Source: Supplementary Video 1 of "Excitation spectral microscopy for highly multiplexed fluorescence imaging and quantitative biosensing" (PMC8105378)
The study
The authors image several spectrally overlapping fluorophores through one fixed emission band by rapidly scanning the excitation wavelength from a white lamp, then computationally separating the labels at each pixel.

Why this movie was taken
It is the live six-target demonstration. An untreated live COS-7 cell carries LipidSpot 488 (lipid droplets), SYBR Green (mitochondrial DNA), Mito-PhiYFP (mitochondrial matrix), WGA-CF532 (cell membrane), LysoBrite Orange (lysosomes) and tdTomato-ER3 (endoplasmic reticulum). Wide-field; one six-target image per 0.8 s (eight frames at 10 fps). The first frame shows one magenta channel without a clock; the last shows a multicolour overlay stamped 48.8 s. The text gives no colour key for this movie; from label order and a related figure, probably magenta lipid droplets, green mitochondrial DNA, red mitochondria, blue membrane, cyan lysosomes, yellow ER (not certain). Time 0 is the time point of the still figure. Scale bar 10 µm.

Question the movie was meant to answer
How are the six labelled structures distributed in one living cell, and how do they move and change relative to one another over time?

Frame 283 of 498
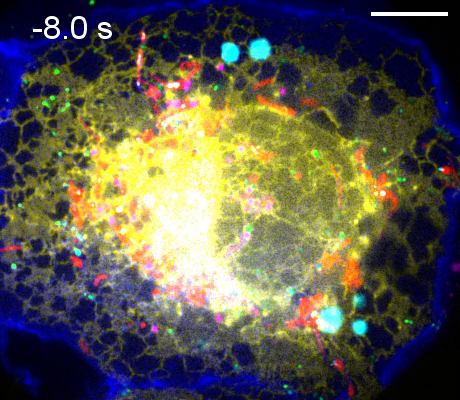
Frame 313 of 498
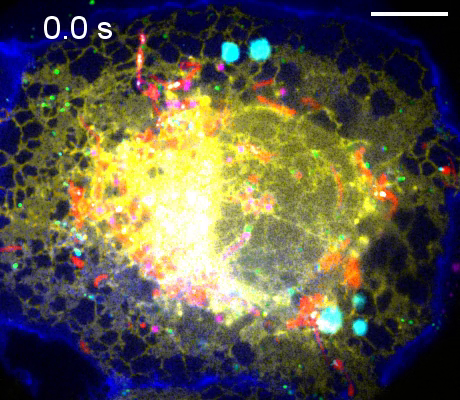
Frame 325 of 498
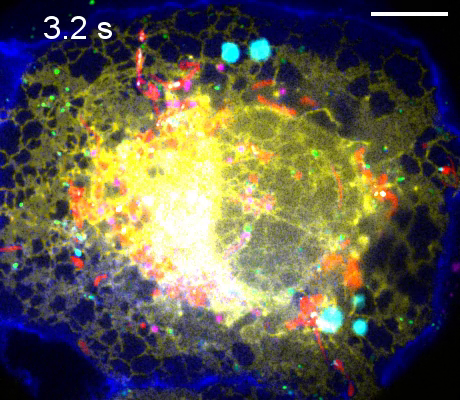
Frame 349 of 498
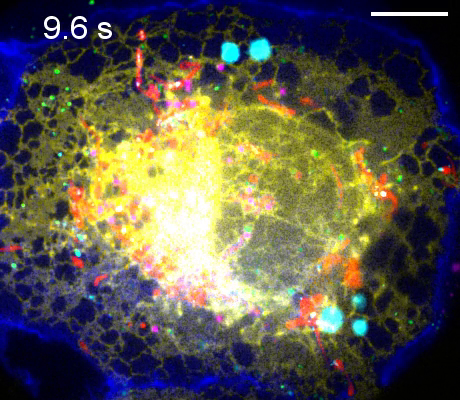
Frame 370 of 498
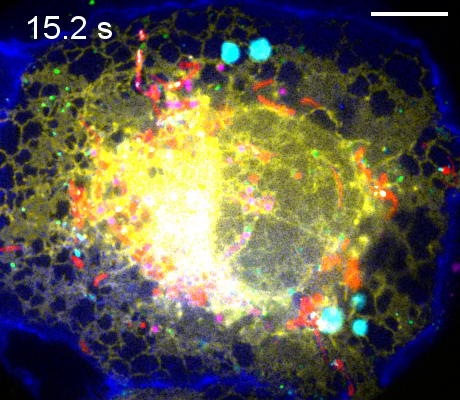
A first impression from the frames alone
Lysosome stays fixed in the gap while the mitochondrion divides and both ends move. Seen: the matrix link falls after 0 s, is near background by about 4 s and does not return through 48.8 s. The ends part to about 1.6-1.7 µm, yet the lysosome that lay at the neck from the start stays in place and follows neither piece. ER strands meet there, and SYBR-type signal reaches the neck just before the break. Known: ER and lysosomes mark many division sites in HeLa cells (PMC8429648). Inference: the lysosome may be anchored to ER or cytoskeleton rather than to either mitochondrial end, so it would mark a fixed division site instead of being carried by the organelle. This is one event, in projection.

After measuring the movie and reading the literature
A lysosome stays put while a mitochondrion splits
In one cell, the two ends of a splitting mitochondrion pull away from a lysosome that hardly moves, but several other lysosomes in the same field are just as still, and the lysosome at the split site is already the paper's own finding.

First, the limits. This is 1 event in 1 cell, no other movie can repeat it, and there is no outer-membrane marker or depth information, so complete division and true contact are inferred. The one anchoring test I could run gave a mixed answer.

A single upright mitochondrion near the top of the COS-7 cell separates into a short nucleoid-bearing tip and a longer shaft. The authors picked this event themselves: their text says lysosome and ER both marked the fission site, and Fig. 2d shows it at two times. What I did not find in the paper or its supplement is what the lysosome does afterwards.

I measured that in Video 2, the magnified copy with ER and membrane removed. The observation holds. The lysosome shifted 0.09 µm net in 97 s with negligible drift. The matrix gap opened from 0.39 µm at 0 s to 1.15 µm at 4 s and 1.61 µm at 48 s, and both ends retreated from the lysosome. The opening appears at three thresholds, though its size varies. The link stayed near the floor at all 59 time points from 1.6 s.

Several measurements go against the fuller reading. The link was faint and flickering before the break, dim at 14 earlier time points, and the tip slid towards the lysosome before recoiling, so the time of scission is uncertain. The lysosome lay about 0.2 µm beside the neck. DNA signal entered the neck at the same time point as the matrix loss, not demonstrably before. The lysosome was present from the start, so no recruitment is seen.

Is it anchored to ER? The local ER also stayed within about one pixel. But the residual movements agree only sideways (rho 0.68), not vertically (-0.04), and a lysosome elsewhere, without a bright ER ring, agrees as well (0.73). Stillness is also not special: 12 of 20 lysosomes, this one included, were nearly still, and three others just as still. The dark ER core at the lysosome occurs at others too.

Independent work in HeLa cells found ER at 73/73 divisions and lysosomes at 43/73, with the ER recruiting lysosomes; it also reports that only 3/100 pre-existing three-way contacts led to division. A still lysosome left beside the gap is compatible with that model, and equally with a bystander.

I judge this a real, modest addition to an event already reported: a new case of a known kind. Seen: the lysosome stays and both ends leave. Untested: what holds it and whether it matters. Many divisions, scored against matched still lysosomes away from division sites, would decide.

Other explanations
1. Chance bystander: a still lysosome beside the neck in projection (about 30%, raised). For: 12 of 20 lysosomes nearly still, 0.2 µm offset, present from the first time point so no recruitment seen, no clear co-movement with ER. Against: the weakest part of the neck stays beside it for 50 s; lysosomes were at 43/73 divisions in HeLa cells, so association is expected.
2. Incomplete division: a thin matrix bridge below the display floor, an outer-membrane bridge, or one out of focus (about 10-15%, can coexist). For: no outer-membrane marker, clipped 8-bit display, 14 dim time points before the break that recovered. Against: 59 consecutive low points, both ends leaving the neck.
3. Separation already complete before 0 s, the tip merely returning to touch (about 15%, can coexist). For: dim neck from -14 to -5.6 s, then tip approach. Against: faint continuous matrix in the time-averaged images before the break.
4. Imaging artefact: drift, duplicated frames or channel mixing creating the gap or the lysosome (below 3%). Against: drift at most 0.05 px, one frame per time point used, single-label crosstalk small (Fig. S2h). Channel competition at an overlapping pixel is not excluded for the ER hole.

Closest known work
PMC8105378 (source, opened): the same event; lysosome and ER at the fission site, mtDNA divided. No tracks, no anchoring claim.
PMC8429648 (opened, passages), nearest independent work: in HeLa, ER at 73/73 divisions and lysosomes at 43/73; ER contact came before lysosome recruitment in about 91%; ER recruits lysosomes through VAP-ORP1L; many three-way contacts (shown in several lines including COS-7) stable well beyond 10 s. Only 3/100 pre-existing three-way contacts led to fission. Same: ER and lysosome at the site. Differs: here the lysosome is there from the start, and its position is tracked after the break. I saw no such tracking in the passages read. It also relays that Rab7 GTP hydrolysis separates lysosomes from mitochondria and that blocking release from the division site reduces fission.
PMC10998583 (opened, passages): thin mitochondrial tubules divide or retract under tension; relevant to the recoil, no lysosome at the site in the passages seen.
PMC11245118 (opened, passages): ER-associated actin at mitochondrial, endosomal and lysosomal fission sites; a possible scaffold, not a lysosome left at a mitochondrial division.
PMC6209448 (tried, not available): unchecked.
Left as new: one tracked lysosome that joined neither daughter for about 46 s.

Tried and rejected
Drift and duplicated frames as causes rejected. ER 'ring with dark core' as proof of wrapping rejected. 'SYBR signal reaches the neck just before the break' not supported as an order: same time point, 1.6 s. My own earlier reading that lysosome and ER share the same small shift was weakened by the masked test: agreement in x only, and a lysosome elsewhere does as well. In that test the point (168,221) left only 34 usable pixels and was discarded. A later shaft excursion towards the lysosome at 13.6-15.2 s did not re-form a link. Fig. 2 gives the colour key (green lysosome, cyan DNA), opposite to the briefing's guess for those two; the first reader's lysosome is the right object. First script failed for a missing module.

